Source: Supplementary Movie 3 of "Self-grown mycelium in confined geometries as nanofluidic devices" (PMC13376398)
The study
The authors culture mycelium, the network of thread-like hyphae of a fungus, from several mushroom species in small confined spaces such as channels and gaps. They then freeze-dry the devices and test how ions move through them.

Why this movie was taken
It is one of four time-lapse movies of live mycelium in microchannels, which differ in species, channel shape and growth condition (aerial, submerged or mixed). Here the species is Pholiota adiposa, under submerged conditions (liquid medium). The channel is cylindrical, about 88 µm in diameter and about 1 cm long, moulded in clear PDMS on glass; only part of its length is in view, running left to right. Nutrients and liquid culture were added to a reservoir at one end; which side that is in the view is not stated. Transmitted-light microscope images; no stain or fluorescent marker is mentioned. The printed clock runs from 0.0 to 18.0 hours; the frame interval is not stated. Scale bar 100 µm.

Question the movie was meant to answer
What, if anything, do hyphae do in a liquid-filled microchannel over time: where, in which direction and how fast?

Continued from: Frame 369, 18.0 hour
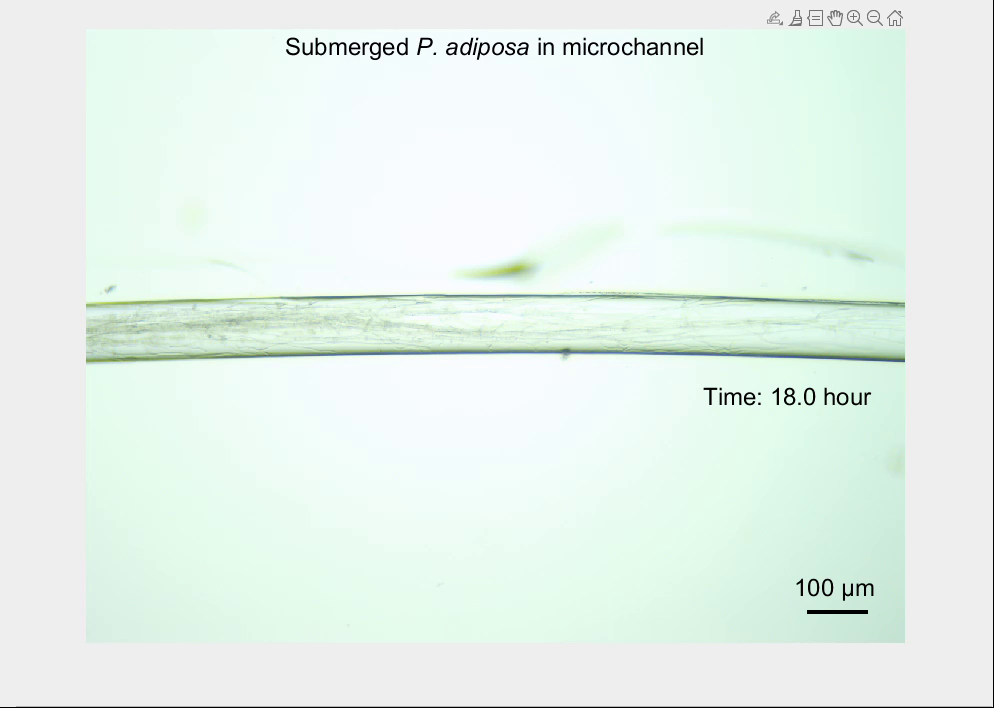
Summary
*Pholiota adiposa* colonises space with walled hyphae. From other work, these lengthen at the tip, where secretory vesicles deliver wall material and turgor drives expansion, while branching behind the tip builds a network. At 0 h a few faint filaments occupied one end of this stretch, and the rest of the lumen looked empty. By 6 h many lengthwise and oblique hyphae crossed the first 300 to 400 µm, and finer ones ran far ahead. The leader could be placed, faintly, at about 740 µm into view at 4.5 h, then clearly at 905 µm at 6.5 h, 1,140 µm at 9.5 h and 1,330 µm at 12.0 h; by 12.5 h it had left the view, and three followers reached the far end between about 14 and 15.5 h. Side branches appeared behind these tips from about 9 h and grew more slowly. The network kept filling in throughout, and by 18 h it was densest near the probable entry end and sparser farther along. Some distal hyphae also shifted sideways, probably passively. Cytoplasm from the compartments behind probably fed the tips, but no transport was visible.

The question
The movie answers the question partly. Where: hyphae grow in both the open liquid and along the walls, and eventually span the visible stretch (6, 9.5, 14 and 18 h). Direction: the front advances away from the end where hyphae first appear (0, 6 and 9.5 h), with no clear growth back. Whether this is away from the reservoir is unknown, because its side is not stated. Speed: six or so leading and following tips advanced at about 70 to 85 µm per hour, the leader at a nearly constant 80 from 4.5 to 12.0 h; branches averaged about 30 to 50. Two other wood-inhabiting basidiomycetes in microchannels extended at about 36 and 98 µm per hour (PMC12109565). Images half an hour apart hide shorter pauses, and nothing separates a nutrient response from confinement alone.

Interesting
First, formed hyphae moved sideways while their tips elongated. The leader's filament crossed the lumen to one wall between 5.5 and 7.0 h, then drifted back past mid-lumen by 12 h, and a follower left the same wall after 13 h. They may be loosely held and bent by flow or by pushing from behind, or roll around the curved wall in one sense, which would look like reversal in projection. I am confident of displacement, not of its cause; tracer beads with three-dimensional imaging would test it.

Second, the leader and followers showed no clear slowing as the mycelium behind thickened, on the wall or off it. Supply from behind may sustain them, or local nutrients and oxygen may suffice; in *Trichoderma reesei* only the nearest few compartments behind the tip support its extension (PMC12069525). Confidence in the steady rate is good, in its cause low; laser-severing hyphae at set distances behind the tip, or varying medium and oxygen, would separate these.

Third, branches grew at roughly half the leaders' rate, and thickening continued near the entry end long after the leader had passed, leaving a density gradient at 18 h. This could reflect colony age, delayed branching with tips sharing supply, or nutrient or oxygen gradients. I am confident of the gradient, but not of its cause; membrane dye, lineage tracing of branches and oxygen sensing in channels fed from either end would help.

